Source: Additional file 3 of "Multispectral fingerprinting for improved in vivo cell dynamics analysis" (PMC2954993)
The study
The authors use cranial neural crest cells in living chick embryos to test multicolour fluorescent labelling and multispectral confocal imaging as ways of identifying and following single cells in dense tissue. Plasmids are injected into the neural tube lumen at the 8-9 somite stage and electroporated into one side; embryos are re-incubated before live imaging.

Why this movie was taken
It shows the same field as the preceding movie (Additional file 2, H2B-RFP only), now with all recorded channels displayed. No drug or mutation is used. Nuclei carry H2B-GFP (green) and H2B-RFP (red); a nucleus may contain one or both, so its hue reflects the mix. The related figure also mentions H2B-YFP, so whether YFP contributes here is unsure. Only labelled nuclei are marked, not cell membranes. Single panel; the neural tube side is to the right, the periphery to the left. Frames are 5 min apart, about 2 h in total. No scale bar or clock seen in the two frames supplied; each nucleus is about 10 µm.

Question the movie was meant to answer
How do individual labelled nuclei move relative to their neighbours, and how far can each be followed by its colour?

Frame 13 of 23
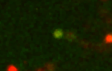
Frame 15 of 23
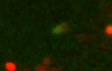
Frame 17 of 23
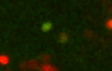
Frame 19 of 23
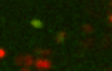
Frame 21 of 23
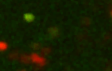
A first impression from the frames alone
Relative to the surrounding tissue, the follower makes a sustained axial retreat after the encounter, not a brief hop and pause. Seen: while the reference nuclei shift steadily one way along the embryo's axis, by about a quarter of a diameter per frame, the mixed nucleus moves the other way (frames 15-17) and then nearly holds its axial position (17-20). Inference: subtracting the shared shift turns the apparent pause into continued counter-movement totalling roughly two diameters over about 25 min. It rejoins the drift at frames 20-23. The GFP-rich partner also lags the axial drift during frames 15-18, but mainly leaves outward. This weakens note 9, which called any repulsion brief on the basis of raw positions. Persistent repolarisation after touching is what contact inhibition of locomotion, known in neural crest, would predict, but contact itself was not seen.

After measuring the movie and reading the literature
Cell moves against its neighbours' drift after near-touch
In one recorded event, after two migrating chick nuclei overlapped in the image, one moved about two nuclear diameters against its labelled neighbours' shared drift over 25 minutes, mostly in the first ten minutes, and whether the meeting caused this is untested.

This is one encounter in one movie, with no membrane label, no cells matched for lacking an encounter, and no secure marker of the surrounding tissue. The movement can be confirmed; its cause cannot.

Two neural crest nuclei, one rich in green and one mixed, come together and part. The first reader said that, judged against its surroundings, the mixed one keeps retreating along the embryo's axis rather than hopping and stopping.

The movement is there. Fits in red and green agree to about 0.7 pixel, where a nucleus spans about ten. From frame 15 to 20 the mixed nucleus shifts 8 pixels one way, while every reference nucleus measurable at each step moves the other way. Relative to them it retreats 17-22 pixels by frame 19 (4 of 4 references) and 20-25 by frame 20 (2 of 2). It then rejoins them.

"Sustained" needs trimming. Two thirds of the retreat happens in the first two steps; the rest, 5-8 pixels over 15 minutes, is a nucleus standing nearly still axially while others move on. Whether it travels through tissue depends on whether the tissue shares the drift. Unlabelled background points weakly the same way but is inconclusive. Both nuclei also fade and partly recover, so depth may matter.

Does the encounter explain it? In favour, none of 46 five-step windows from nine other nuclei reached even 13 pixels, whereas this one reached 22. Against, the same nucleus made a 13-pixel excursion on first approach, and it moves away along the line joining the nuclei in only two or three steps; afterwards the gap grows because the partner runs outward. Its movement often looks sideways to that line, but this varies with channel and reference. Contact inhibition therefore remains possible, neither shown nor excluded.

The source paper reports cells crossing and separating, and for another pair shows "contact" and parting (Figure 4). Figure 5 and the two supplementary figures contain no drift-corrected path for this pair. The nearest study opened, in the same region of the chick, found cells moving randomly relative to one another, remaining neighbours for 37 +/- 14 minutes and sometimes migrating against the flow (PMC4893160). This pair stayed close for about 35 minutes.

The other movie of this field is the same recording in one colour. Verdict: displacement against labelled neighbours confirmed; "in tissue" inferred; cause untested, with ordinary movement slightly ahead. What is new is a single episode. A membrane label, a mesenchyme marker and many encounters against matched solitary cells would decide it.

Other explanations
1. Contact inhibition of locomotion with repolarisation, about 27%. FOR: timing just after the smallest gap; excursion larger than in 46 of 46 windows of other nuclei; follower moves away from the partner at 16-17 with every reference and both channels. AGAINST: not sustained along the contact line. Away movement occurs in 2-3 of 5 steps (red) and is zero or negative by 18-20 in nearly every version; later separation comes from the partner moving outward at 3.3-4.0 px/frame. Sideways movement exceeds along-line movement in 3 of 5 steps raw and 3-4 of 4-5 with single references in red, but only 2 of 5 raw and 2 of 4 with one reference in green. So the sideways argument is suggestive and depends on the reference. Repolarisation and contact unseen.

2. Depth-dependent drift or projection artefact, about 15%. Follower red falls 90 to 31 units (frames 1-14), recovers to 48; partner 126 to 41, then 75. They may lie in a layer that shares less of the drift. AGAINST as full cause: the follower's raw +6.8 px step at 16-17 has no match in any reference (largest raw step that way 3.4 px).

3. Identity error during overlap, about 5%. Green/red 0.41-0.64 in frames 1-13 and 0.54-0.82 in 15-20; partner 1.2-1.7; dim tubeward nucleus about 0. A swap with either is contradicted; the follower's ratio did rise, so an unseen second mixed nucleus is not fully excluded.

4. Tracking noise or whole-frame jump, about 3%: channels agree and no reference jumps.

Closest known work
PMC4893160 (opened), nearest: chick r4 cranial crest nuclei in 3D move randomly relative to one another, change neighbours about every 35 min and can migrate persistently against the group's flow. Same: species, tissue, counter-flow movement, timescale. Different: population statistics. Left as new: only this single post-encounter episode and its time course.

PMC5536867 (opened): contact inhibition in Xenopus crest, single-cell collision assays. Same: separation after collision. Different: species, and contact measured directly.

PMC3367809 (opened): chick chain-migration model; lists both moving towards contacts and contact inhibition as reported, and calls the in vivo role of contact inhibition in chains unclear.

PMC4552721, PMC3877381, PMC4509518 (abstracts or openings only): crest cells move away after contact.

PMC2635562 (2008 in vivo contact inhibition, cited by PMC3367809): tried, not available.

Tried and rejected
- My earlier statement that the follower moves mostly sideways to the contact line: narrowed, since it holds in 2-4 of 4-5 steps depending on channel and reference.
- My earlier 65% for ordinary movement: lowered to 50%, because 0 of 46 windows in 9 other nuclei reached 13 px.
- An early neighbour's excursion of +10.6 px becomes 10.0 when the pair is left out of the drift estimate.
- Green-background drift with ordinary masks: rejected; in frames 15-20 the peak ran leftward like the partner, suggesting its halo. Wider exclusion: weak.
- Whole-frame phase correlation failed on an argument error, not used.
- S2 as a replicate: same field.
- Lateral small nucleus after frame 17: merged fits, left out of drift steps, but its 15-19 figure (+18.5) uses the frame-19 fit.
- Bright tube-edge nucleus after frame 16 is cut by the image border; less reliable.
- Early tracks are unrefined peaks, so frames 1-8 are rougher.

